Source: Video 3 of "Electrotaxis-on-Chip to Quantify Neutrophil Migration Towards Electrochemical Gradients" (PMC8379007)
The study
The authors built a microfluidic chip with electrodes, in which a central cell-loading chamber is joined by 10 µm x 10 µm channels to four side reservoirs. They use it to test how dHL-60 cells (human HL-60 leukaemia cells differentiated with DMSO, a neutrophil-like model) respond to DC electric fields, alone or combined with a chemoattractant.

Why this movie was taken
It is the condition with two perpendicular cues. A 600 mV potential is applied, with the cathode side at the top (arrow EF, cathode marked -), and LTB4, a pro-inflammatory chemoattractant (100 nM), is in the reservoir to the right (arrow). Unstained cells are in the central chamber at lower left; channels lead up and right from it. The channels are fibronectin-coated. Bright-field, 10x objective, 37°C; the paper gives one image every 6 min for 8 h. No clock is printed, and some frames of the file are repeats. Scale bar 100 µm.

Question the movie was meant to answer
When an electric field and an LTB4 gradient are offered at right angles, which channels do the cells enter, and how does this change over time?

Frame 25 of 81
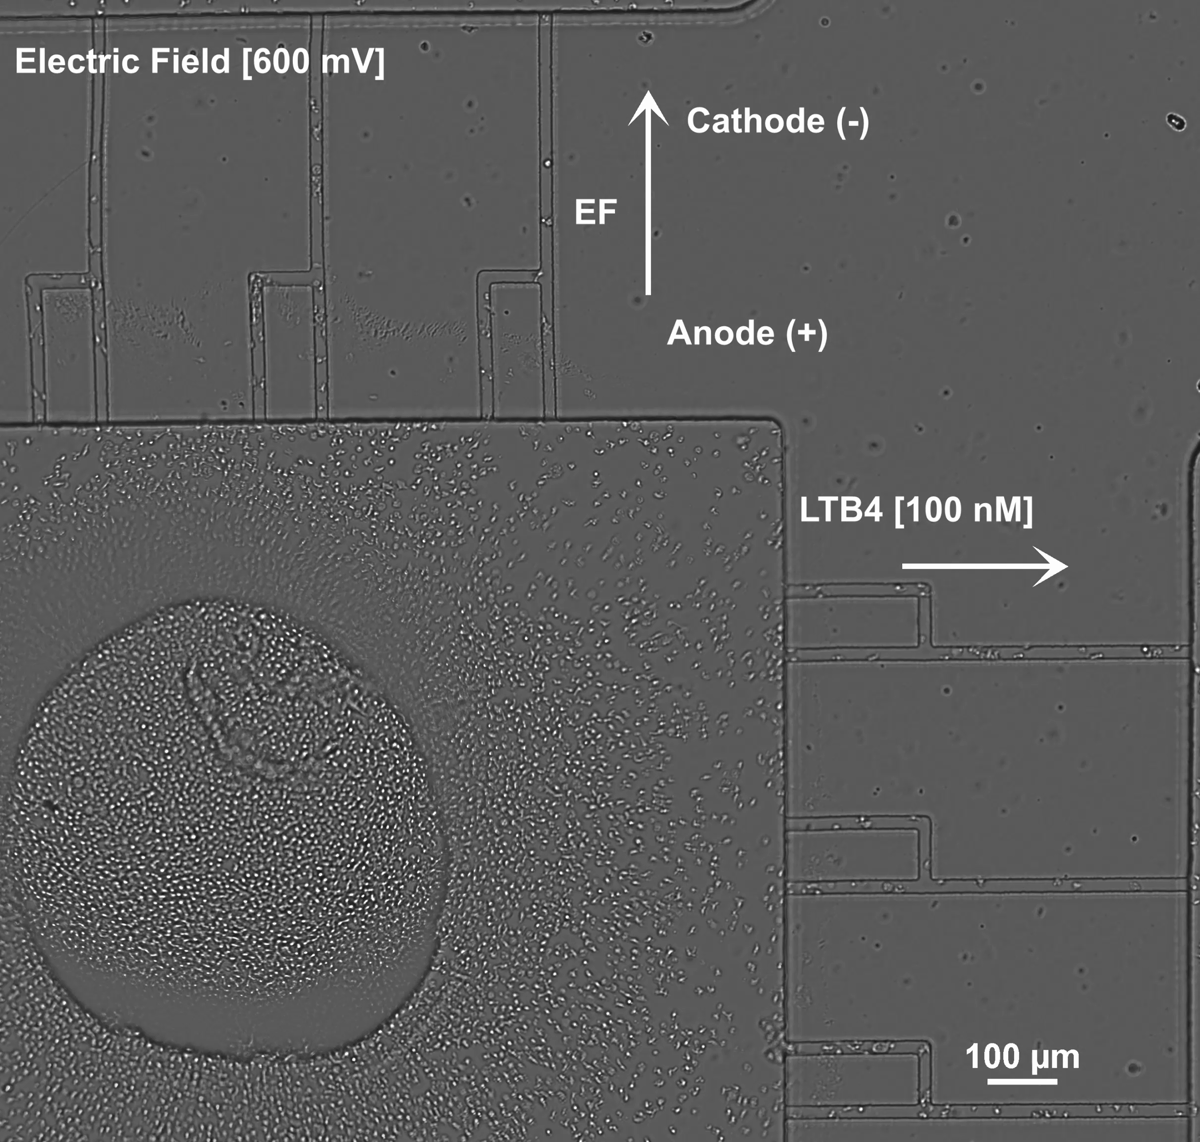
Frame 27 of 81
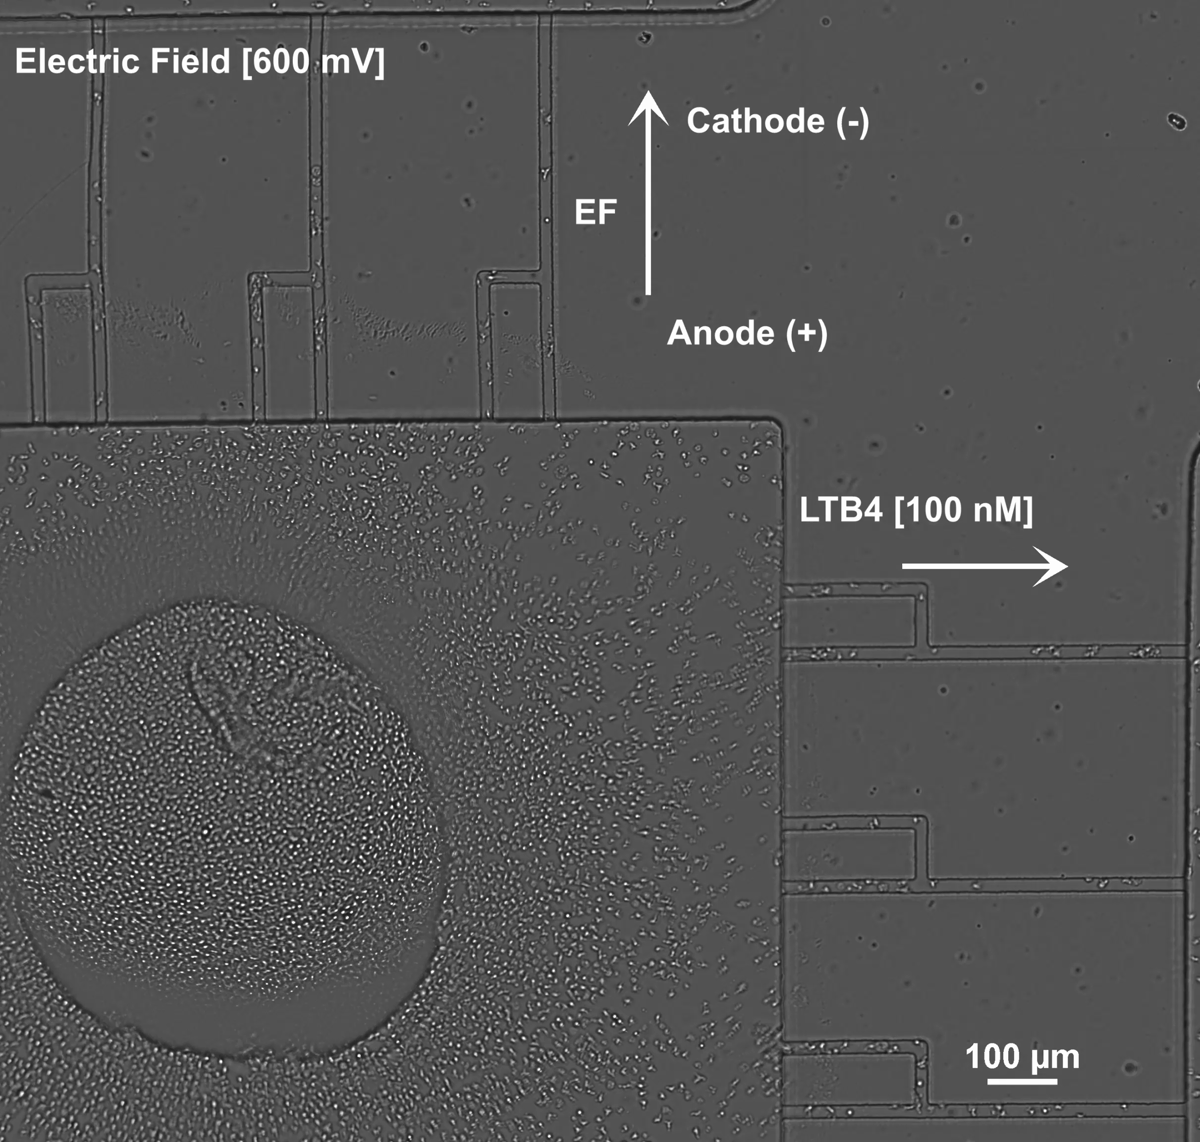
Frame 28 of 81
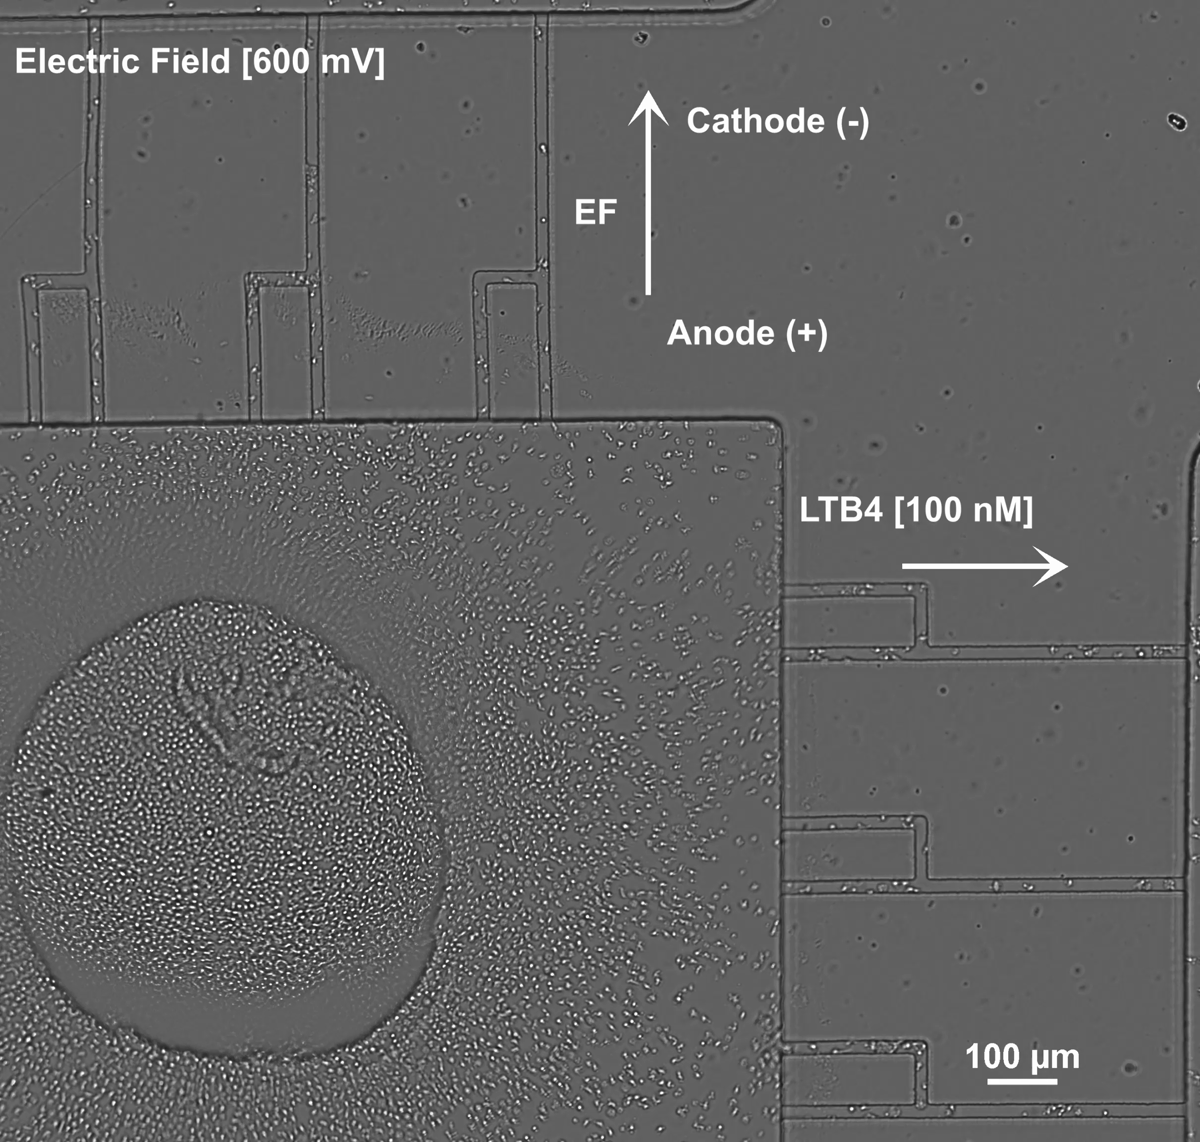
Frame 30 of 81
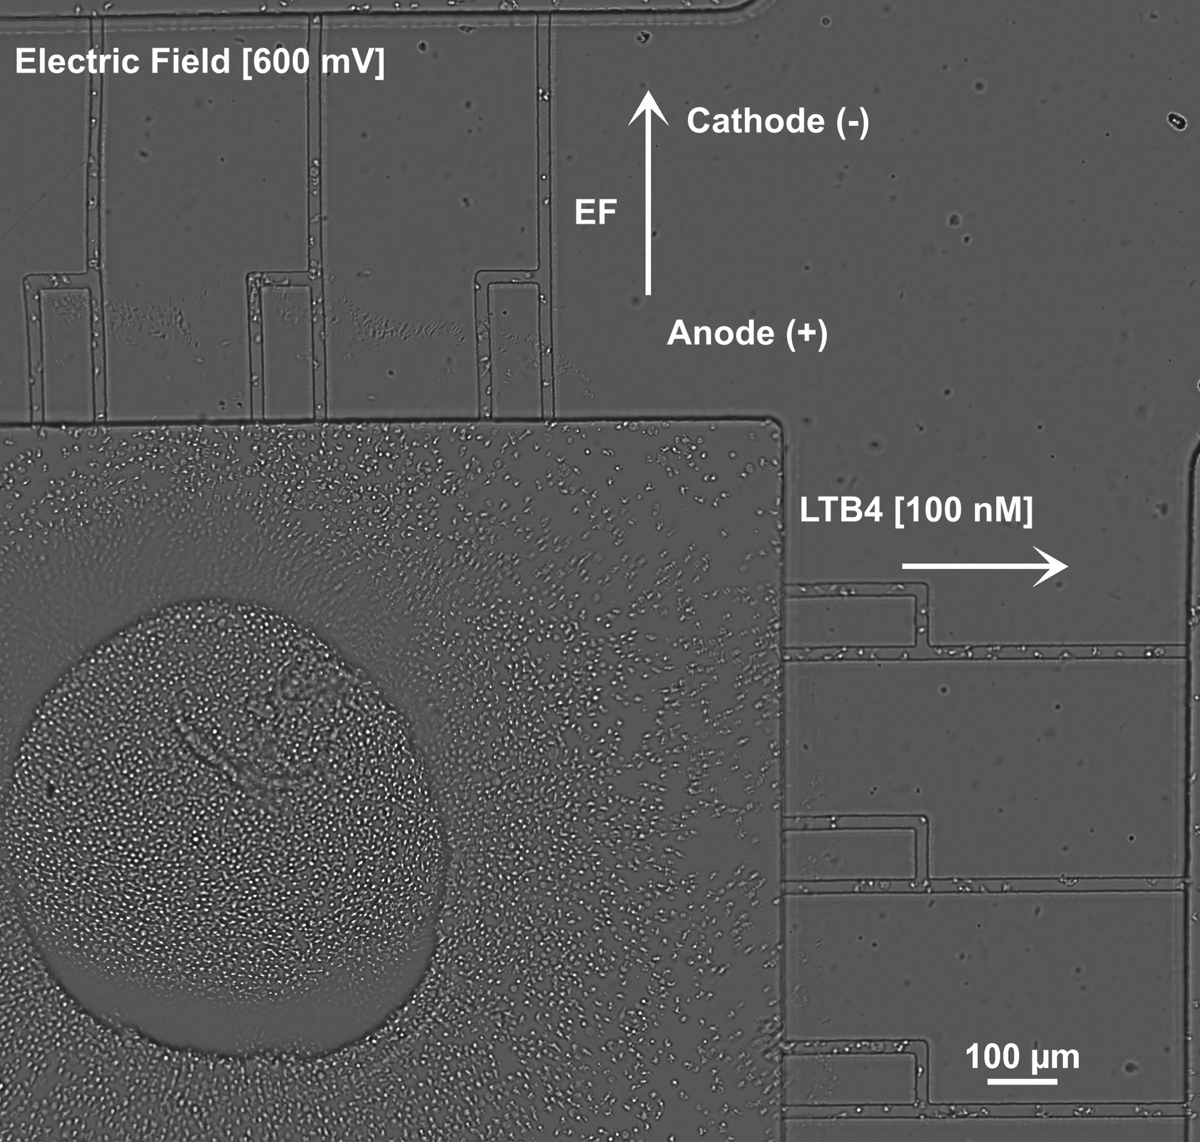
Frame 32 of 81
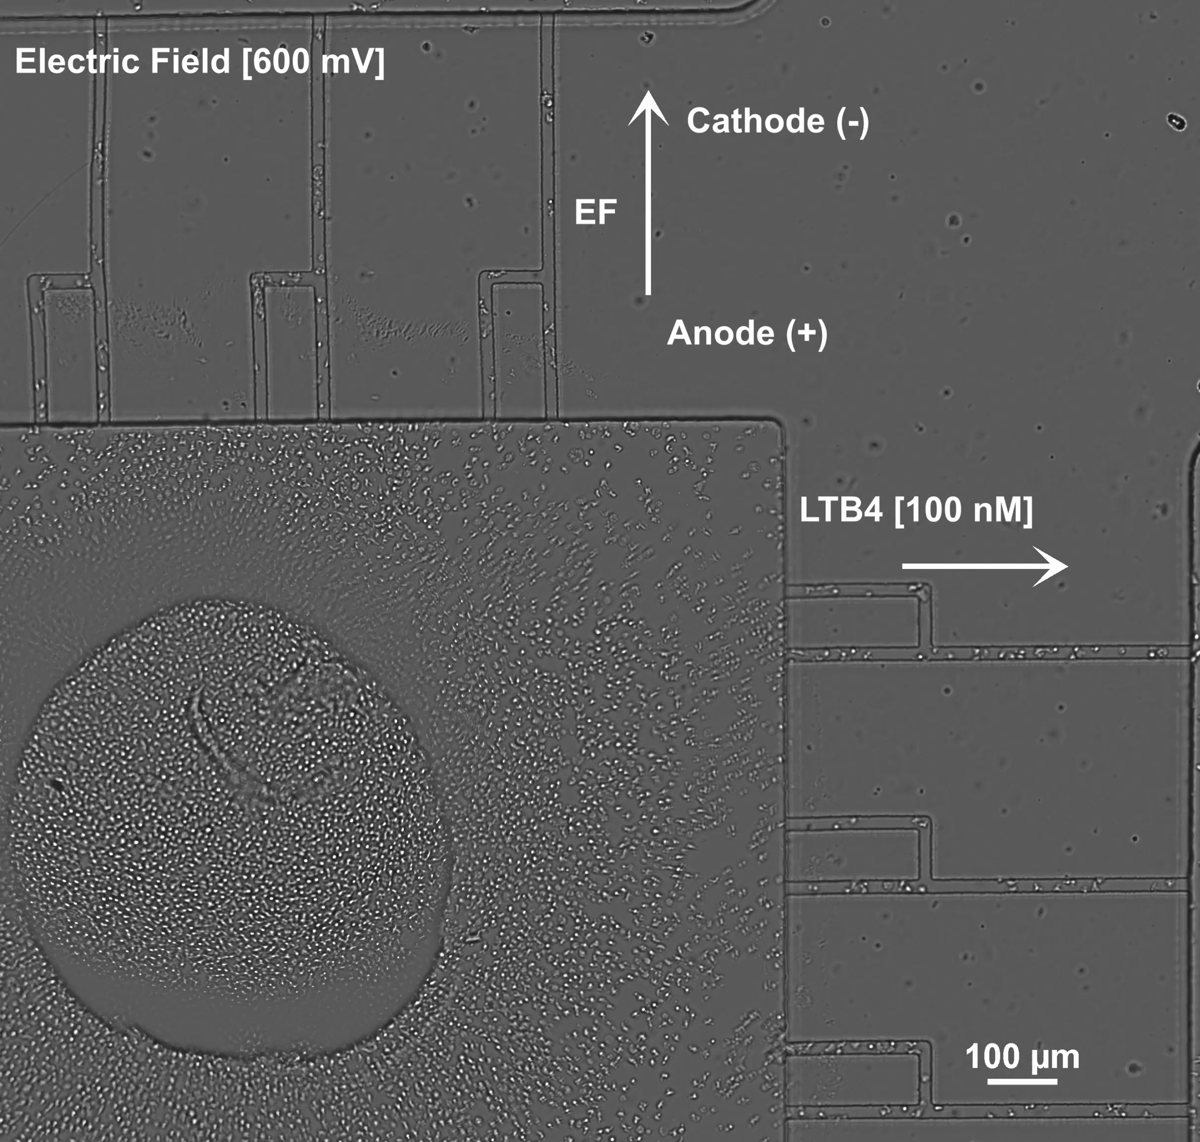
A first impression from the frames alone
Late, oppositely routed drift of rounded cells: out of the LTB4 channels to the chamber, and on toward the cathode reservoir. Seen (from my whole-movie notes; these frames are not in the sheets here): more cells are rounded, those in LTB4 channels move back toward the chamber at up to about 5 µm/min, and those in the cathode channel edge toward the cathode at about 1-1.5 µm/min, often keeping their spacing. Inference: together these trace one path, LTB4 reservoir to chamber to cathode reservoir, as expected if cells that have lost grip become passive tracers of a slow flow. Known: negatively charged channel walls drive electro-osmosis toward the cathode, and the side arm could supply return fluid; unequal reservoir levels or evaporation would do the same. Such flow would also carry LTB4 into the chamber and flatten the gradient. It would then mimic electrotaxis and undo chemotaxis at once. Active reversal after gradient loss or BLT1 desensitisation remains possible.

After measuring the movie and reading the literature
Rounded cells slide along channels late on
Late in one movie most cells round up and nearly stop crawling, yet many in the narrow channels slide back out of the attractant channels or on towards the cathode, probably because slow liquid movement carries them, although the cause of any such flow was not tested.

First, what could not be tested: there are no beads, no dye and no field-off or reversed movie of this condition, so liquid flow is inferred, not seen.

The late sliding is real but less uniform than first described. After removal of stage jitter, 19 of 29 track fragments in the three LTB4 stems move back to the chamber at 0.5 um/min or more. In cathode channels 1 and 3, 14 of 25 move towards the cathode, against 2 of 20 in channel 2. Clear common motion is found in two of six stems: LTB4 B, where 4 of 4 tracked bodies slow together from 2.8 to about 0.5 um/min, and cathode 3 in frames 76-80. In LTB4 A, C and cathode 1 the speeds scatter widely.

The setting matters. In the chamber cells round up and slow late on, though the correlation measure is noisy, and a crystal-like rectangle that had moved lies still from about frame 68. Videos 1 and 4 show no such general arrest by eye. Its cause is unknown, and since the supplement reports over 90% viability I do not call the cells dead.

Crawling cells would have to change speed in step to produce the pattern in LTB4 B, so passive carriage is the best reading, at about 0.6. Channel 2 holds large round bodies and stands still; blockage or firm attachment would look alike. Against it, fixed bodies sit beside drifting ones, and most near the chamber mouths do not move.

The proposed single loop from LTB4 reservoir to cathode is poorly supported. The LTB4 leg nearly dies out while the cathode leg continues, and cathode 3 was near rest when the LTB4 leg was fastest. Two separate drives are equally allowed. Methods mention medium changes every four hours, near frame 41, and net LTB4 reversal appears between frames 41 and 62 while cells are motile. That part may be true reverse migration or gradient loss; no medium change is visible.

Video 1 has a few slow cathode-ward bodies, weak support for a cathode-ward flow, but one of them stood still for many frames first. Video 2 has too few cells.

I found no report of the slide in the source text, Figures 2, 3, 4 and 6, or supplement text; supplementary images were not seen. Arrest and reversal are known for single dHL-60 cells (PMC7804120). The paper's 2.9 um/min for this condition is of the size of the slide, so late frames are unsafe for speed without beads. Most likely this is an experimental artefact in one movie.

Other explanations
1) One electro-osmotic path LTB4 reservoir-chamber-cathode (the reader's inference): about 0.1. For: cathode-ward direction; slow bodies in Video 1. Against: the LTB4 leg falls from about 4.5 to 0.2-0.7 um/min while the cathode leg stays near 2-2.9, and cath3 was near zero in frames 64-70 when the LTB4 leg was fastest. Unseen anode and media arms could balance this. Untested without field-off or reversed movies.
2) Pressure imbalance, evaporation or handling: about 0.35, within the passive 0.6. For: the decaying LTB4 leg; Methods say medium was changed every four hours to keep the level, near frame 41. Against: no change is visible or timed in this movie; no test possible here.
3) Active reverse migration after gradient loss or BLT1 desensitisation: about 0.3 late, about 0.5 for frames 41-60 when cells were motile. For: reversal precedes arrest and speeds vary between cells in A and C. Against late: 4 of 4 in B slow together after rounding.
4) Electrophoresis of negative cells: under 0.05; it should push towards the anode (established knowledge).
5) Stage drift: excluded by registration and by fixed bodies in the same frames.

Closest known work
Nearest opened: PMC7804120 (one passage): dHL-60 cells in tapered channels show persistent, arrest, oscillation and reverse patterns. Same: arrest and reversal in these cells. Different: there they are patterns of single cells, with no field and no shared slide in the passage read. What is left as new is only the late, partly shared slide of rounded cells in this electrotaxis chip, seen in one movie. PMC8379007 (opened): the source, which does not mention it. Abstract openings only, not opened: PMC5507070 (changing gradients limit neutrophil accumulation), PMC5789854 (neutrophils in LTB4 mazes), PMC5621068 (electrotaxis review; evaporation in conventional assays), PMC6722731 (gravity-driven flow in a chemotaxis device).

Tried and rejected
Registration on a window with overlay text gave false zero drift; replaced. Blind row-correlation was useless in cathode channels (shuffled null 0.77-0.84) and in LTB4 A late passes the null mainly because bodies are fixed. Nearest-neighbour tracking lost LTB4 B at its fastest phase (frames 63-71), so that speed rests on rigid-shift matching and row shifts. Roundness does not separate drifting from fixed late bodies (aspect ratios overlap, about 1.1-1.9), so the reader's own test was inconclusive. The early lag test was noisy; its asymmetry has no error estimate, and LTB4 C was already reversed in frames 41-52 while A and B were not.

